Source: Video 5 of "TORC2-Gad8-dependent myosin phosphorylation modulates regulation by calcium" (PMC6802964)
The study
The authors work on Myo1, the only class I myosin of the fission yeast Schizosaccharomyces pombe, which associates with membranes and is needed for endocytosis, actin organization and spore formation. They ask how phosphorylation of a serine in its neck region, calcium, and the calmodulin-like light chains Cam1 and Cam2 relate to its behaviour in growing cells and in cells going through mating, meiosis and spore formation.

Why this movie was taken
It is one of a set of four comparable movies (Myo1, Cam1, Cam2, actin), each showing vegetative and meiotic cells. Here the cells are mNeongreen.myo1: Myo1 is tagged with the fluorescent protein mNeongreen and shown in greyscale, so brighter means more Myo1. Single panel, widefield fluorescence, live cells; each frame is a maximum projection of 13 z-slices, with a stated rate of 650 ms per frame. The arrow marks the meiotic cell; the caption describes the others only as vegetative. No clock or scale bar is visible in the supplied frames.

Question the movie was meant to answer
How do Myo1 foci behave over time in vegetative cells and in meiotic cells?

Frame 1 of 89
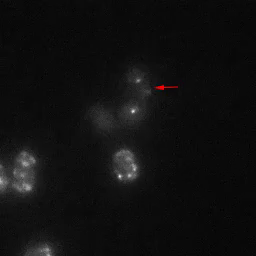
Myo1 is a single-headed motor that binds the plasma membrane through its tail, while its neck carries the calmodulin-like light chains that this study relates to calcium and phosphorylation. In growing fission yeast, Myo1 joins cortical endocytic patches, where it is known to promote Arp2/3-driven actin assembly and to help the membrane bend inward against turgor; it appears and peaks 1-2 s ahead of the actin crosslinker fimbrin, which assembles in about 7 s [PMC4527290], so a site usually holds Myo1 for roughly ten to twenty seconds. After starvation, mating cells fuse into a zygote that undergoes meiosis and packages its nuclei into spores, which needs new membrane and a reorganized actin system. The movie asks whether Myo1 foci turn over differently in these two states.

At the start, the vegetative cells are rich in Myo1: the short oval cell carries many foci around its cortex, the brightest at one end, and a longer neighbour has clusters toward both ends with weaker signal between, consistent with several endocytic sites at different stages. The arrowed meiotic cell is much dimmer, with one compact focus in each of two rounded lobes and a faint patch in a smaller compartment between them. A dim body without a clear focus continues the bent line, making four compartments in all. The meiotic cells in the companion Cam1 and Cam2 movies are chains of four round bodies, so this may be an ascus with developing spores and the dim body its fourth member; no outline or spore-membrane marker confirms this. One frame cannot reveal focus lifetime or movement.

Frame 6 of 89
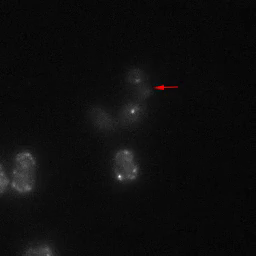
Individual Myo1 patches in the vegetative cells are already turning over, out of step with one another. The movie repeats each z-stack three times, so only two new stacks separate these views: 1.3 s if each takes the stated 650 ms, about 4 s if that rate counts the repeats. Durations are therefore best counted in stacks. The oval cell keeps its brightest focus at one end, while the neighbouring focus at that end loses more than half its signal, mostly after frame 3, and one focus on the adjacent side holds on. A focus at the opposite tip becomes more distinct. The longer neighbour loses its strongest clusters. The foci fade in place, as expected if Myo1 leaves the membrane when a patch finishes: in fission yeast, Myo1 stays at the membrane while the vesicle moves inward [PMC4527290].

In the meiotic cell, the focus in the lobe nearer the oval cell holds its position and stays compact, whereas the other lobe's focus loses over a third of its signal and the patch between them fades. Each stack is displayed relative to its brightest focus, so the general dimming, which includes the empty background, says nothing about Myo1; only differences between foci do. This is too short to call the surviving meiotic focus long-lived.

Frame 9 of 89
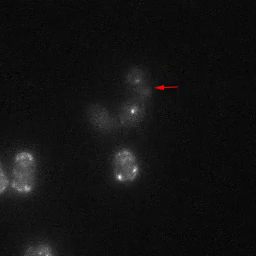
Vegetative cells are loading Myo1 onto some cortical patches while others persist. Within one new stack, the oval cell strengthens the focus on its side, which fits an endocytic site recruiting more of the motor. Its brightest end focus stays in place, now for four stacks. In the longer neighbour, Myo1 gathers into clearer foci at both tips, with little in the middle, matching the known concentration of endocytosis at growing ends.

The meiotic cell keeps its compact focus fixed and undiminished in the lobe nearer the oval cell, and the other lobe's focus survives but weakens further. A faint spot appears at the edge of the nearer lobe, just strong enough to be a possible new focus.

Diffuse signal rises in every cell, but so does the empty background, so this is a change in display and only uneven changes between foci reveal turnover.

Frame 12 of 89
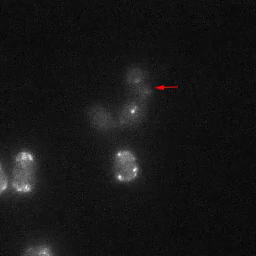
Vegetative cells keep assembling endocytic sites within a single new stack, each on its own schedule. The oval cell builds a distinct Myo1 focus at the corner of the end opposite its brightest one, where there was only weak, grainy signal before. This fits Myo1 being recruited from the cytoplasm to a local patch of membrane, probably with the proteins that activate Arp2/3. The older end focus stays put but is weaker after five stacks, while the side focus persists. The longer neighbour loads more Myo1 at one tip and shows several small foci across the other, so both ends remain active.

The meiotic cell's compact focus has not moved but has begun to lose Myo1, by about a quarter relative to its surroundings. The other lobe's focus is fainter too. A weak spot appears in the compartment between the lobes, barely above background. The faint spot at the nearer lobe's edge is hard to tell from the diffuse signal around it. Five stacks are still too few to separate a stable meiotic focus from an ordinary patch.

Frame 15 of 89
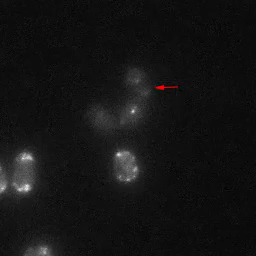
Myo1 has now left one of the oval cell's strongest endocytic sites within one new stack. The bright corner focus at the end farther from the meiotic cell collapses to a few weak specks, while the corner focus at the opposite end stays put and is now the cell's strongest; the side focus remains but dims. A drop this local points to Myo1 dissociating from that membrane patch, since bleaching would dim all the foci, and a 13-slice projection makes a focus slipping out of view unlikely. The specks could be leftover Myo1 or weaker neighbouring patches no longer masked by it.

The longer neighbour keeps Myo1 at both tips but redistributes it within them, most clearly as a brighter cluster on one side of a tip, probably several overlapping patches.

The meiotic cell's compact focus has not moved in six stacks and outlasts the strong vegetative focus just lost, although it too has given up about a third of its Myo1 since the start. The other lobe's weak focus and the faint edge spot also persist. Slower meiotic turnover is suggested, but six stacks of one focus cannot establish it.

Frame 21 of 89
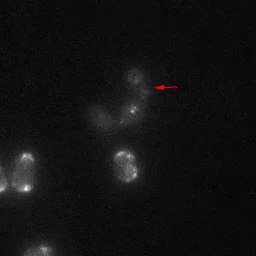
The vegetative cells complete another round of Myo1 turnover in two new stacks. The oval cell's corner focus at the end facing the meiotic cell is still compact after one stack, then gives way to a weaker arc along that end while a new focus appears at its other shoulder. That corner focus formed at about frame 12, so it dominated for only three stacks or so before releasing its Myo1. The specks at the far end disappear, but Myo1 brightens along the neighbouring side. In the longer neighbour, one tip narrows from several foci to one dominant focus.

The meiotic cell keeps its main focus for eight stacks, but the focus elongates and then resolves into two adjacent spots. The upper spot gains while the lower one holds or slowly fades, so a second Myo1 assembly loading beside the old one is likelier than one structure shifting. The spot at that lobe's edge is now clearer and persists, so this cell is not simply static.

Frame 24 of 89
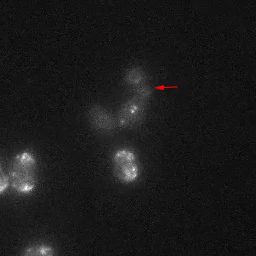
Vegetative cells keep redistributing Myo1 among neighbouring cortical patches within one new stack. In the oval cell, the arc at the end facing the meiotic cell breaks into smaller specks and the shoulder focus loses contrast, while a focus on the side near the far end stays distinct. The longer neighbour gathers Myo1 into a compact focus at one tip, and at the other its dominant focus spreads into a short band, probably adjoining patches loading and unloading out of step. Empty background and the focus-free body brighten too, so the overall rise is not Myo1 recruitment.

The meiotic cell's paired spots keep their positions and spacing, which favours two neighbouring assemblies over a passing distortion. The older, lower spot has now lost about a third of its Myo1 in one stack, while the upper changes little, so the two are approaching equal strength. The spot at that lobe's edge becomes rounder and clearer, making a real, weak focus likely, whereas the other lobe's focus almost merges with the diffuse signal.

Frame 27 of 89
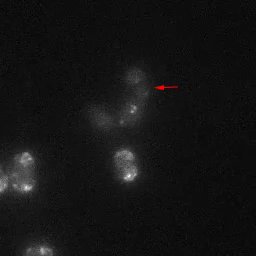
The oval vegetative cell shifts Myo1 to a different endocytic site at the end away from the meiotic cell within one new stack. A bright focus appears at that tip, where there was only grainy signal, while the side focus just above it fades. The new focus gains about threefold relative to the background, so the recruitment is real. Loss at one patch and loading at another is likelier than Myo1 sliding along the cortex, though these frames cannot exclude it. At the opposite end, the specks blend into a smoother arc, with no patch dominant. In the longer neighbour, the band at one tip condenses to one main focus, while the compact focus at the other tip becomes a bent cluster.

The meiotic cell keeps Myo1 at its main site, now for ten stacks, and the upper of the paired spots has gained enough to match the older lower one. This supports a young assembly loading next to an ageing one. The edge spot persists in place with nearly steady Myo1.

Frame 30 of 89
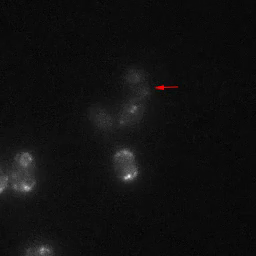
The oval vegetative cell now concentrates Myo1 at its two ends as the signal on its side clears. At the end away from the meiotic cell, the recently loaded focus stays put, gains further and resolves into a bright spot with a smaller one beside it, probably two adjoining endocytic patches. The side focus just above has almost gone, so Myo1 has finished leaving that site. At the opposite end, the smooth arc sharpens into a thin cortical crescent with small foci, suggesting several weak patches loading there. The longer neighbour keeps one tip's main focus but loses the bent cluster at the other, leaving dimmer foci around that cortex.

The meiotic cell still holds Myo1 at its main site after eleven stacks, but the balance within the pair has reversed: the older lower spot continues to weaken while the upper one holds, and their spacing is unchanged. Unequal fates at a fixed distance fit two assemblies with their own timing. The edge spot also persists in place, and the other lobe has almost no focus left.

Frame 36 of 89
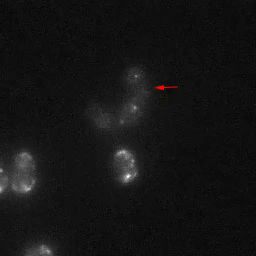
The meiotic cell now turns over Myo1 too: over two new stacks, one focus forms while another is lost. A compact focus appears in the lobe farther from the oval cell, where only diffuse signal was left. It is already distinct halfway through and lies about one focus-width from the earlier focus there, so it is probably a new assembly rather than a refilled one. At the main site, the lower spot fades to a trace and the upper remains as strong as before, confirming separate assemblies with their own lifetimes. The lower one was present from the start and so held Myo1 for at least eleven stacks. The edge spot, first seen at frame 9, has lasted ten stacks.

The oval vegetative cell keeps its bright end focus, now past its peak in its fourth stack, while several small foci appear along one side, consistent with fresh endocytic sites. The longer neighbour loses its dominant tip focus, then rebuilds a cluster nearby.

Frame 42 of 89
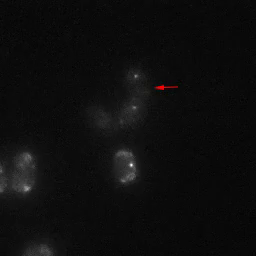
The oval vegetative cell moves its main Myo1 load from its end to its side within two new stacks, as one endocytic site finishes and another matures. One of the small side foci noted earlier strengthens by halfway, then becomes the cell's brightest, most compact spot, about five times stronger relative to background than when first seen. The bright focus at the end away from the meiotic cell weakens in the first stack and is lost by the next, leaving only weaker foci, after about five stacks. In the longer neighbour, Myo1 at one tip condenses into a single cluster.

The meiotic cell keeps loading both of its main foci. The farther lobe's new focus nearly doubles, now in its fourth stack, and the remaining spot at the main site gains by more than a third before easing slightly, roughly ten stacks after it could first be resolved beside its partner. A vegetative focus rose and vanished in half that many stacks, which strengthens the case for slower meiotic turnover. The edge spot persists, somewhat weaker at the end.

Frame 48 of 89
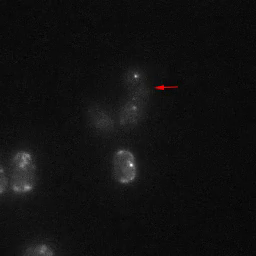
The vegetative cells keep recruiting Myo1 to new cortical sites while one mature patch persists. Over two new stacks, the oval cell holds its bright side focus in place, now five or so stacks after it began to strengthen and just past its peak. The foci at its end away from the meiotic cell blend into a cortical band, probably weak patches out of step. The longer neighbour keeps a single dominant cluster at one tip for one stack, then loads Myo1 at that tip's other corner too, while several foci spread through the opposite tip.

In the meiotic cell, the farther lobe's new focus keeps gaining and becomes the stronger one. The main site's remaining spot passes its peak and loses about a quarter of its Myo1, so the motor is probably starting to leave. The edge spot fades close to the diffuse signal after about fourteen stacks, and a small, short-lived spot appears between the main site and the middle compartment. Even these long-occupied sites therefore turn over.

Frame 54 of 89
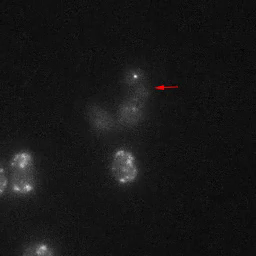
The oval vegetative cell now dismantles the endocytic site that dominated its side, and Myo1 spreads over many smaller patches. Within one new stack the bright side focus loses its compact peak and becomes a weaker, elongated group. In the next, several modest foci line that side and more dot the cell face, while the band at the end away from the meiotic cell resolves into separate foci. The lost focus lasted about six stacks from when it began to strengthen, as expected for an ordinary patch releasing Myo1. The general rise in background may exaggerate some of the new specks. The longer neighbour keeps Myo1 clustered at both tips, with little in its middle.

The meiotic cell holds the farther lobe's focus sharp and bright into its eighth stack, at its peak halfway through and outlasting that vegetative focus. Its main site shrinks to a faint spot as the second assembly there loses half its Myo1. That decline has taken five stacks from its peak, against three for the vegetative side focus, but two meiotic foci are too few to establish a general difference.

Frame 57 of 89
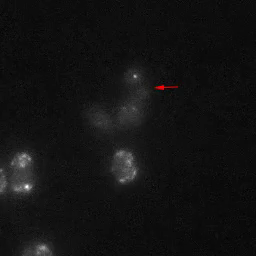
The longer vegetative neighbour concentrates Myo1 at a single endocytic site within one new stack. At the tip farther from the meiotic cell, one corner's cluster tightens into a bright, compact focus while the other corner weakens. The focus gains strongly relative to the background, so this is probably real recruitment to a maturing patch, or several patches peaking together. The opposite tip keeps its group of smaller foci. In the oval cell, the scattered foci lose contrast and no new site dominates, though part of this is the general dimming.

The meiotic cell keeps the farther lobe's focus compact and in place for nine stacks, slightly dimmer. The main site still holds a faint Myo1 spot, so its loss is incomplete. A second faint spot is now discernible at the margin of the same lobe, well away from the old edge spot and on the side nearer the far lobe. It is probably a new site just starting to load, since the old edge position shows nothing above the diffuse signal.

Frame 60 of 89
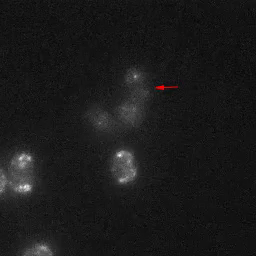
The oval vegetative cell loads Myo1 onto a new endocytic site at its end facing the meiotic cell within one new stack. A compact focus appears at one corner, where there was only a weak crescent, while most foci along the side change little. Background and diffuse signal rise too, but a gain this local points to real recruitment. In the longer neighbour, the single dominant focus gives way to two or three adjoining spots across the same tip, so that peak was brief: probably one patch is releasing Myo1 as its neighbours load. Foci at the opposite tip's corners sharpen.

The meiotic cell's farther-lobe focus stays in place but loses nearly half its signal in this one stack, so Myo1 is now clearly leaving. Its main-site spot barely stands out from the diffuse signal, some fifteen stacks after it could first be resolved; the newer spot at that lobe's margin is no stronger yet. A faint speck appears in the dim body at the end of the chain, too weak to be sure it is a focus.

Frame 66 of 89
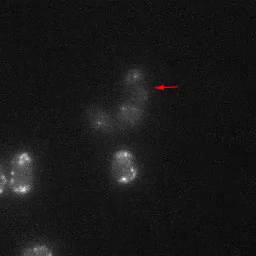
The longer vegetative neighbour now recruits Myo1 to its side cortex as well as its tips. Over two new stacks, weak signal midway along the side away from the oval cell gives way to two distinct foci, while background falls, so new endocytic sites are likely. Its tips stay loaded, so endocytosis is concentrated there but not confined to them. The oval cell's new corner focus weakens as a second focus appears beside it, then disperses, so it lasted only two stacks or so. The cell meanwhile loads Myo1 into a bright focus at the opposite tip and another on its side.

The meiotic cell keeps the farther lobe's focus in place for twelve stacks, but after a pause it dims again, supporting continued Myo1 loss. In the other lobe, the main site no longer stands out clearly, while the newer spot at the lobe's margin strengthens into a distinct focus.

The speck in the dim body has held its position and gained, so it now counts as a real, weak Myo1 focus.

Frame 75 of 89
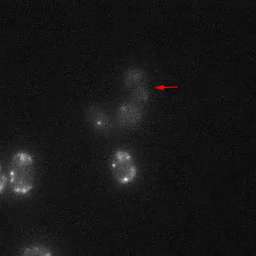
The meiotic cell finishes releasing Myo1 from the farther lobe's focus. Over three new stacks the focus weakens to a faint spot, then merges with the diffuse signal, ending a stay of about twelve stacks. The oval cell's traceable patches lasted about five or six, so slower meiotic turnover gains support, though from few foci. The newer spot at the other lobe's margin peaks in the first two stacks, then starts to fade.

The oval vegetative cell meanwhile builds an endocytic site on its side facing the longer neighbour. A faint Myo1 spot appears within one stack and becomes compact and bright over the next two, probably as Myo1 joins a growing actin patch. Its far-tip focus persists, while the opposite side's focus spreads and dims. The longer neighbour strengthens both side foci, then one weakens while the other keeps gaining, so even adjacent sites run on separate schedules and endocytosis is active away from the tips.

The dim body keeps concentrating Myo1 at one fixed focus, now in its sixth stack and still growing. Dim compartments can therefore still load Myo1 locally.

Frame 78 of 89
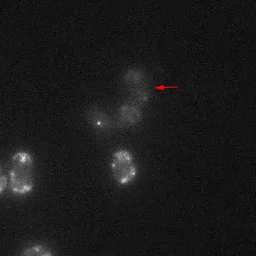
Vegetative cells are releasing Myo1 from their side patches one stack after those sites peaked. The oval cell's side focus, compact and bright a moment ago, weakens in place, and the longer neighbour's dominant side focus loses about half its signal. These drops are confined to the foci, so bleaching or general dimming cannot explain them; both patches are probably disassembling. The longer neighbour meanwhile gathers Myo1 into a bright focus at the tip nearer the meiotic cell and loads one corner of its other tip, so endocytosis is again weighted toward its ends.

The dim body keeps its Myo1 focus fixed and sharper than before in its seventh stack, still gaining while the oval cell's side patch has already passed its peak. This slow build resembles the meiotic foci, as expected if the body belongs to the same meiotic cell, though its state remains unconfirmed.

In the meiotic cell, Myo1 is mostly diffuse in both lobes, and the newer margin spot is close to vanishing. A faint spot at the outer margin of the compartment between the lobes could be a new site, but is too weak to call.

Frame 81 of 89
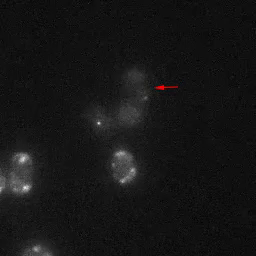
The meiotic cell is loading Myo1 at a new site. The faint spot at the outer margin between its lobes, which was too weak to call before, has sharpened in place within one new stack and gained by more than half relative to background, so local recruitment is likely. Even with Myo1 mostly diffuse in both lobes, this cell can still start a focus, so its slower turnover is not an arrest of assembly.

The vegetative side patches finish what they began. The oval cell's side focus is now only a weak remnant, in the fifth stack since it first appeared, and the longer neighbour's side focus is gone. That neighbour condenses the Myo1 at one corner of its tip farther from the meiotic cell into a compact focus and keeps the cluster at its other tip, so its endocytosis is again polarized to the ends.

The dim body holds its focus fixed and is still adding Myo1 in its eighth stack, already outlasting the oval cell's side patch.

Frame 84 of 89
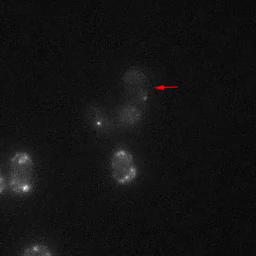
The longer vegetative neighbour is taking one endocytic site toward its peak while dispersing Myo1 at its other end. Over one new stack, the focus at its tip farther from the meiotic cell becomes tighter and stands out more, although diffuse signal falls. The cluster at its opposite tip breaks into several weaker spots, probably as the main patch releases Myo1 and reveals smaller patches beside it.

In the oval cell, the side focus's last remnant is gone, completing that patch's turnover in about five stacks. At the end away from the meiotic cell, the tip focus weakens while a small spot becomes distinct beside it, consistent with adjoining patches out of step.

The meiotic cell's new focus at the outer margin between the lobes keeps gaining, by about a third in this stack. The dim body's focus also still gains, in its ninth stack, and is now the brightest outside the vegetative cells. It has spent longer loading Myo1 than the oval cell's side patch took to appear and vanish.

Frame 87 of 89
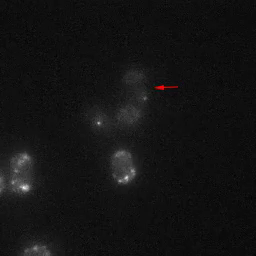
The oval vegetative cell is loading Myo1 onto adjoining endocytic sites at its end away from the meiotic cell. Over one new stack, the small spot noted there becomes that end's brightest focus and another sharpens beside it, probably as two young patches mature together. At the opposite end, Myo1 foci soften into a weak crescent. The longer neighbour's peak focus spreads into a broader, less compact cluster at the same tip, consistent with Myo1 starting to leave or an adjoining patch loading. Small foci also appear along its side away from the oval cell, so its endocytosis is again not confined to the tips.

The dim body shows its first Myo1 loss: its focus stays fixed but drops by about a quarter in its tenth stack, while the diffuse signal around it changes little, making bleaching an unlikely cause. The meiotic cell's new margin focus holds steady, too early to judge its lifetime.

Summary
Myo1 binds cortical membrane and is known to promote Arp2/3 actin assembly at endocytic patches. The movie holds 30 distinct z-stacks, each shown three times. Vegetative cells kept many foci turning over out of step. The oval cell's traceable patches loaded, peaked and dispersed in about five to six stacks (side foci at frames 36–54 and 69–81), mostly in place. The longer neighbour favoured its tips but also loaded its side, most clearly at frames 63–78.

The meiotic cell kept only a few foci. Its main site was two neighbouring assemblies: the first present from the start until about frame 33, the second gaining from about frame 15, peaking at 39 and fading by about 60. A weaker focus at the same lobe's edge lasted from frame 9 to about 48. The farther lobe's early focus faded, and a new one formed about one focus-width away, lasting from about frame 33 to 66. Further sites loaded at another margin of the near lobe (frames 57–75) and at the outer margin between the lobes (from about frame 75).

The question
The movie answers partly. Vegetative Myo1 foci are numerous, cortical and brief. Meiotic foci are few and nearly stationary, the best-traced lasting about 11–15 stacks, roughly twice as long, and they still assemble and disassemble. Meiotic turnover therefore looks slower but not arrested.

The ratio is safer than the seconds. At 650 ms per stack, the movie lasts about 19 s and vegetative patches only 3–4 s; if 650 ms counts the repeated frames, they last about 10–12 s. The clocked companion movie of Myo1 at endocytic sites shows stays of about 10 s at half height, which favours the longer scale.

The evidence is a few foci in one meiotic cell, and the first was already present at the start, so its lifetime is a minimum. Weak meiotic foci can be shorter (frames 57–75). Crowded vegetative patches may hide longer lifetimes. Each stack is displayed relative to its brightest focus, so only relative changes count, and the movie cannot test phosphorylation, calcium or light chains.

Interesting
1. The dim body, initially without a focus, built one from about frame 60, gained until 84 and held it to the end, at least ten stacks. It continues the bent line of the meiotic compartments, and companion Cam1 and Cam2 movies mark chains of four round bodies as meiotic, so it may be the fourth developing spore of the same ascus. I am confident of the focus, moderately of the grouping. Nuclear and spore-membrane markers would test it.

2. Meiotic foci appeared near earlier ones: paired spots from about frame 21, and a displaced replacement in the farther lobe. Local membrane or actin regulators may mark preferred zones. Confidence is low, since few foci could cluster by chance. Longer z-resolved tracking with actin and forespore-membrane markers would test this, and show whether foci lie on the ascus membrane or on the spores.

3. The longer neighbour added side foci after appearing tip-restricted (frames 21 and 66). This could reflect a temporary loosening of polarity, or simply normal sparse side endocytosis. I am confident in the foci but not in a shift. Imaging active Cdc42 alongside Myo1 for several minutes would distinguish these.

